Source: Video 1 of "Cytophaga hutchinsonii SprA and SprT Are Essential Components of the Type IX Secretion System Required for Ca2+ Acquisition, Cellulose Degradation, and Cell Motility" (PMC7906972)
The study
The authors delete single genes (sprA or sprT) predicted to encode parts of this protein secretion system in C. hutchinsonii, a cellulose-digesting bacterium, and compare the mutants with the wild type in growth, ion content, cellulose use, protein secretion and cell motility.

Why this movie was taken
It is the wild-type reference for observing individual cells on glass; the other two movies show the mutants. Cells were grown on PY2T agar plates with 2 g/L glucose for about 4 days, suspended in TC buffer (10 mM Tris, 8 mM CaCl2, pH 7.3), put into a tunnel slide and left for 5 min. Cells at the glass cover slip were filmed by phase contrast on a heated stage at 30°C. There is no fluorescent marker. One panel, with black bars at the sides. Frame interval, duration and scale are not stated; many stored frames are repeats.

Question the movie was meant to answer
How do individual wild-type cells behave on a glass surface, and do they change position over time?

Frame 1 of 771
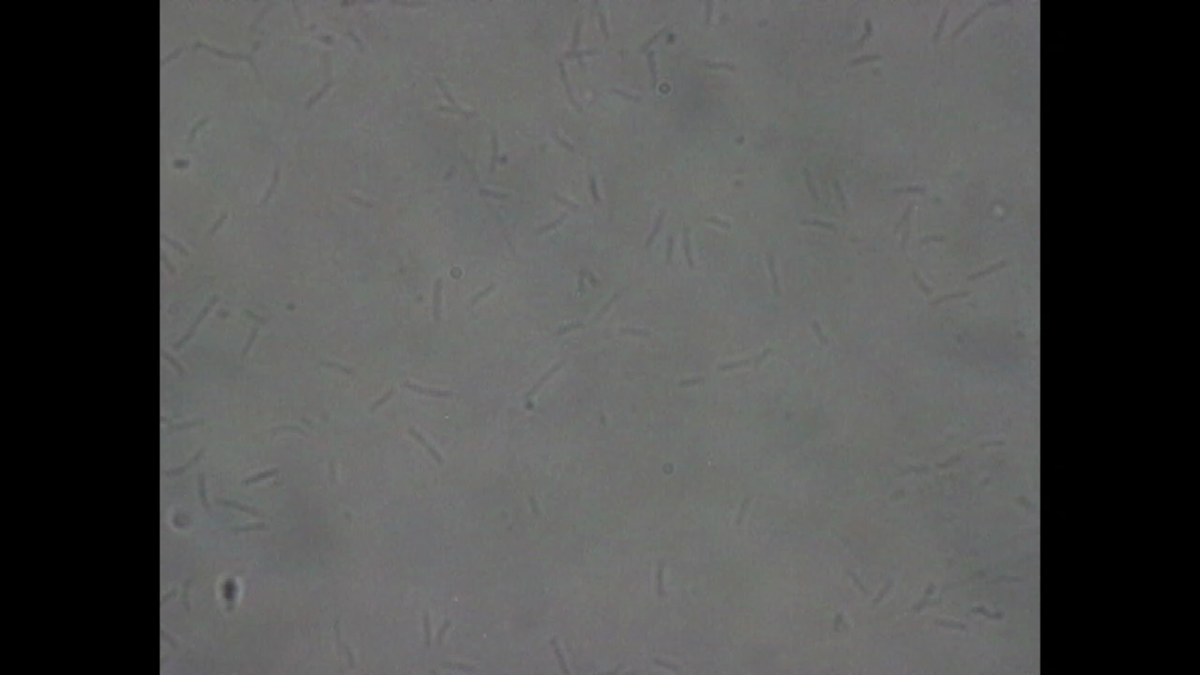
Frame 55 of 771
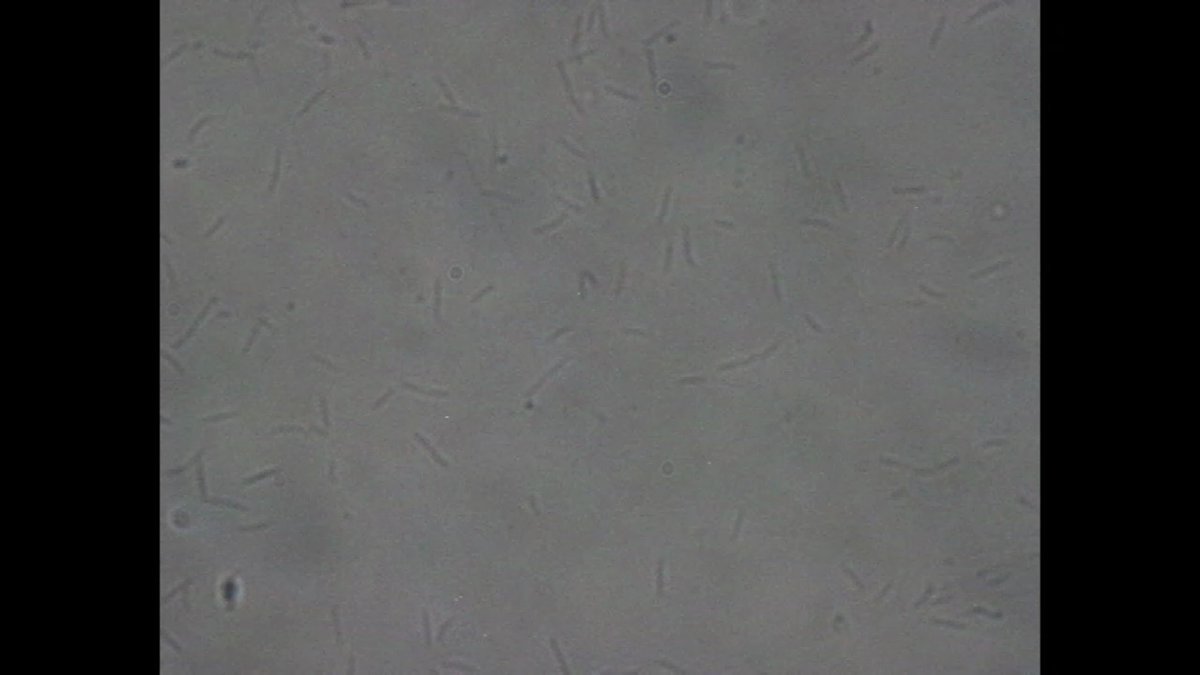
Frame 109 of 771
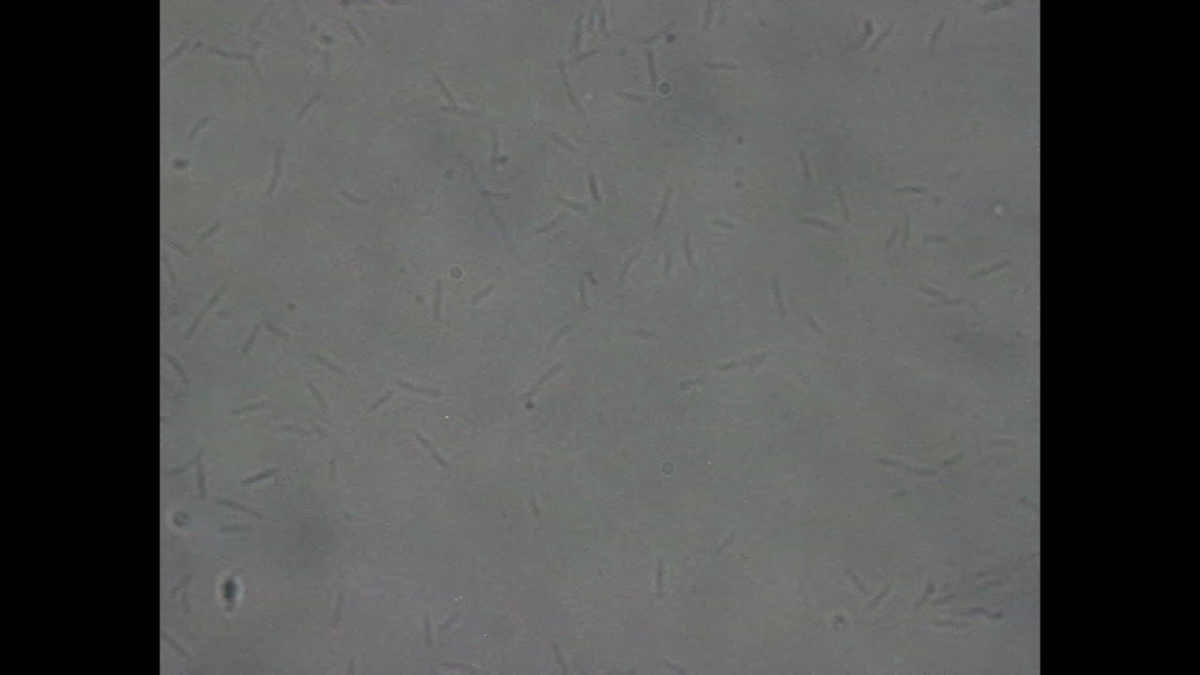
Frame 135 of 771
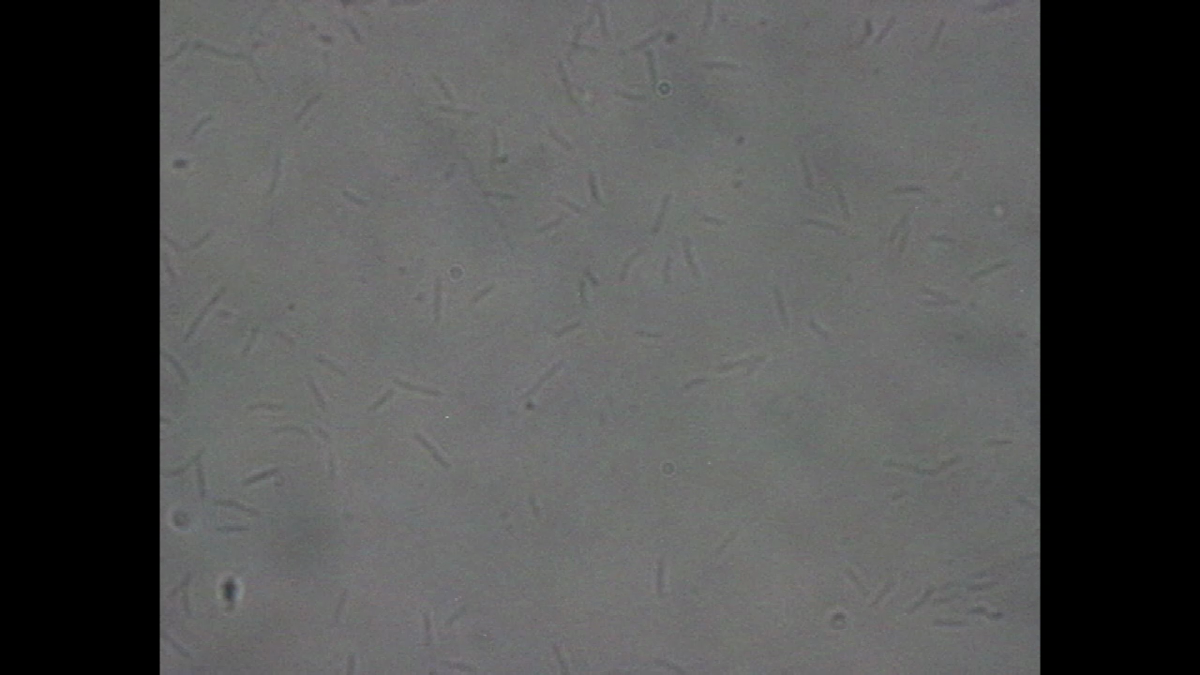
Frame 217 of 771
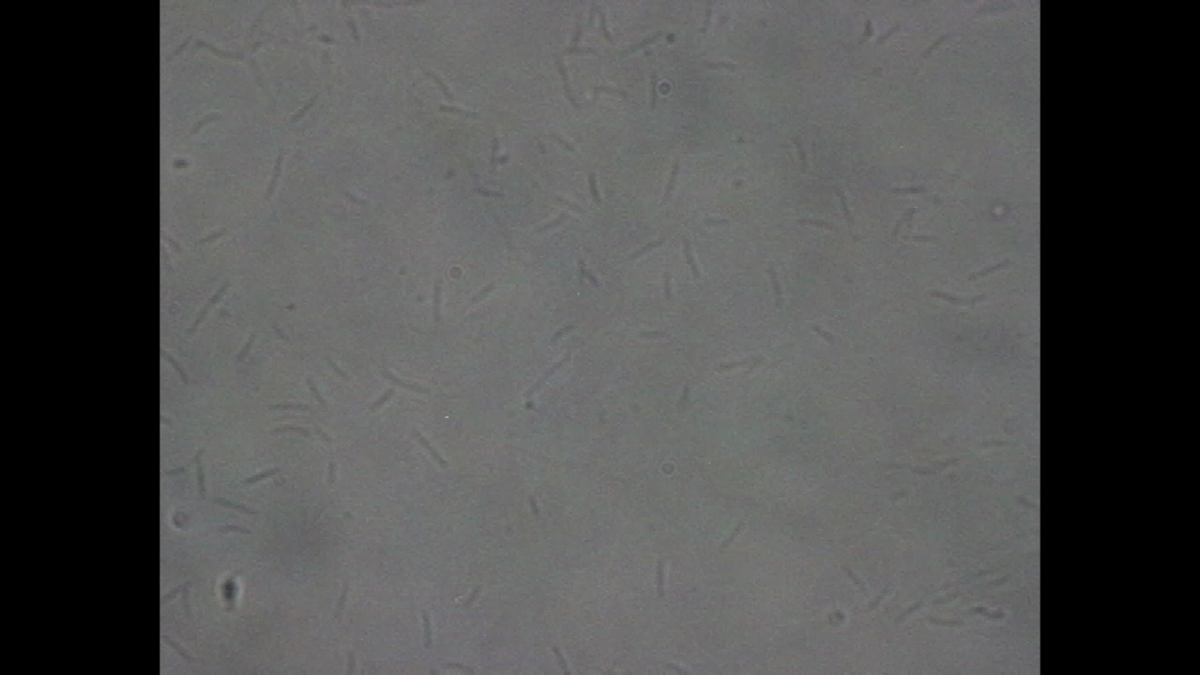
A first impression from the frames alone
A cell that looks anchored slides slowly back and forth along its axis beside a nearly fixed partner. In the close-ups this rod backs toward its partner from the start to about frame 265, moves out again to about frame 507, then backs in further after about frame 661, crossing its partner's upper end by 749-765. Each leg appears to be around half a cell length and builds up over many frames in one direction, while the partner hardly moves. The notes count the pair as mostly resting. Smooth reversing legs do not look like random jitter. In related gliders adhesins travel on a looped track, so opposing adhesin pulls that alternate in dominance could give this (inference). A slow oscillator would be a third behaviour between 'stationary' and 'running', and could be missed by any net-displacement score.

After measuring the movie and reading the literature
Wild-type cells slide back and forth; mutants do not
A wild-type Cytophaga hutchinsonii cell that looks parked on glass really slides back and forth by half to three quarters of its length, as did 20 of 51 testable wild-type cells with reversals, against 0 of 29 and 1 of 49 (a false call) in two non-gliding mutants.

Two tests came out against the first reader and go first. The rod's legs are not smooth runs: its range is no larger than reshuffled steps would give. And neither it nor six other reversing cells is periodic. The mechanism, opposing adhesins, cannot be tested without labels.

The movement itself is real. Cytophaga hutchinsonii crawls over surfaces without flagella or pili, and this rod looks parked beside a nearly fixed partner. After collapsing repeated frames to 96 distinct images and subtracting the partner, it slides about 24 px to frame 246, back 32 px to frame 484, then 36 px to about frame 752. It is about 46 px long, so each leg is half to three quarters of a cell. Both poles move together (r 0.98), the partner's free pole stays within 3 px, and sideways movement is under 2 px. So the cell translates along its axis and is not anchored.

I then asked the same of every cell. Requiring both poles to reverse by at least 10 px, without a template, gives 20 of 51 testable wild-type cells, 0 of 29 sprA cells and 1 of 49 sprT cells. The one sprT call is a stationary bright object beside a cell. The test is not blind in the mutants: imposing the rod's motion on their images was detected in 29 of 29 and 46 of 46. An earlier template tracker flagged 17 mutant cells, but their kymographs are straight bands. There is one field per strain, so cells are not independent replicates, and mutant cells may also hold the glass differently.

Is it a third behaviour between resting and running? I see no gap: among 54 wild-type cells ranges run from 2 to 172 px and speeds from 0.2 to 6.6 px per image. The best explanation is ordinary gliding with frequent reversals, of which this rod is a slow example. That the motion needs SprA and SprT is supported by the counts; what causes each reversal is untested.

The source paper says only that wild-type cells glide vigorously and mutants do not; the passages and figures I read give no tracks or reversals. The nearest published result is in Flavobacterium johnsoniae, where back-and-forth motion on glass is described in wild type, a GldJ truncation and its suppressors. What is left as new is a count in C. hutchinsonii and a practical warning: net displacement alone would miss some active cells. The biological interest is modest.

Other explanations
1. Alternating opposed adhesins (the reader's mechanism): compatible, untestable in unlabelled cells; about 35% as the cause of reversal, within the gliding explanation.
2. Motor direction switching or slipping of the adhesin track, proposed for F. johnsoniae (PMC12239597): equally compatible; about 35%.
3. Passive thermal sliding of a loosely held cell: about 7%. For: random-walk-like steps. Against: perpendicular range under 2 px, long sweeps in many wild-type cells, absent in both mutants. Not excluded, since mutants may be held differently.
4. Contact with the partner drives reversal: about 4%. The frame-484 turn is away from the partner, the rod later crosses it, and other shufflers have no partner.
5. Drift, lens shift or compression: under 1%; the partner and still cells do not share it.
6. Tracker slip: under 1% for this rod, but it accounts for the 17 mutant reversals first flagged by the template tracker.

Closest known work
Nearest: PMC12239597 (opened), F. johnsoniae on glass: wild-type long runs followed by turning events with 'back-and-forth cellular motion'; GldJ deltaC8 cells mostly 'minimal back-and-forth cellular motion'; suppressors show 'oscillatory back-and-forth motion'. Same: axial back-and-forth sliding of a type IX-driven glider. Left as new: a count in C. hutchinsonii (20/51 wild type, none genuine in sprA or sprT fields), including cells with excursions below one cell length.
PMC8986121 (opened): nigericin-treated F. johnsoniae 'appeared to jiggle around the same location'.
PMC5879114 (opened), F. columnare: activity varies with nutrients; no reversal description found.
PMC9870892, PMC9127263 and PMC8564354 (searched within): no matching passage.
Older Cytophaga U67 work on reversals is recalled only; my search did not find it.

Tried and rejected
Periodicity (came out against): 7 cells, smallest p 0.15.
Long-run test on the rod (against): p 0.61 for range versus shuffled steps.
Template-tracker reversals: 30/54 wild type, 6/32 sprA, 11/56 sprT. Mutant flags were static in kymographs, and some wild-type flags were poor too (11 static, 1 and 36 messy), so the stricter template-free count of 20/51 replaces 30/54. It is conservative: it misses cells 33 and 57, which shuttle visibly.
12 wild-type and 6 sprT tracks failed quality limits and are uncounted, so fast or turning cells are under-represented.
Whole-frame drift estimate: may lock on to lens dirt, so partner subtraction was used.
Cannot be run: real speed (no time or length scale), adhesin imaging, replicate wild-type movie.

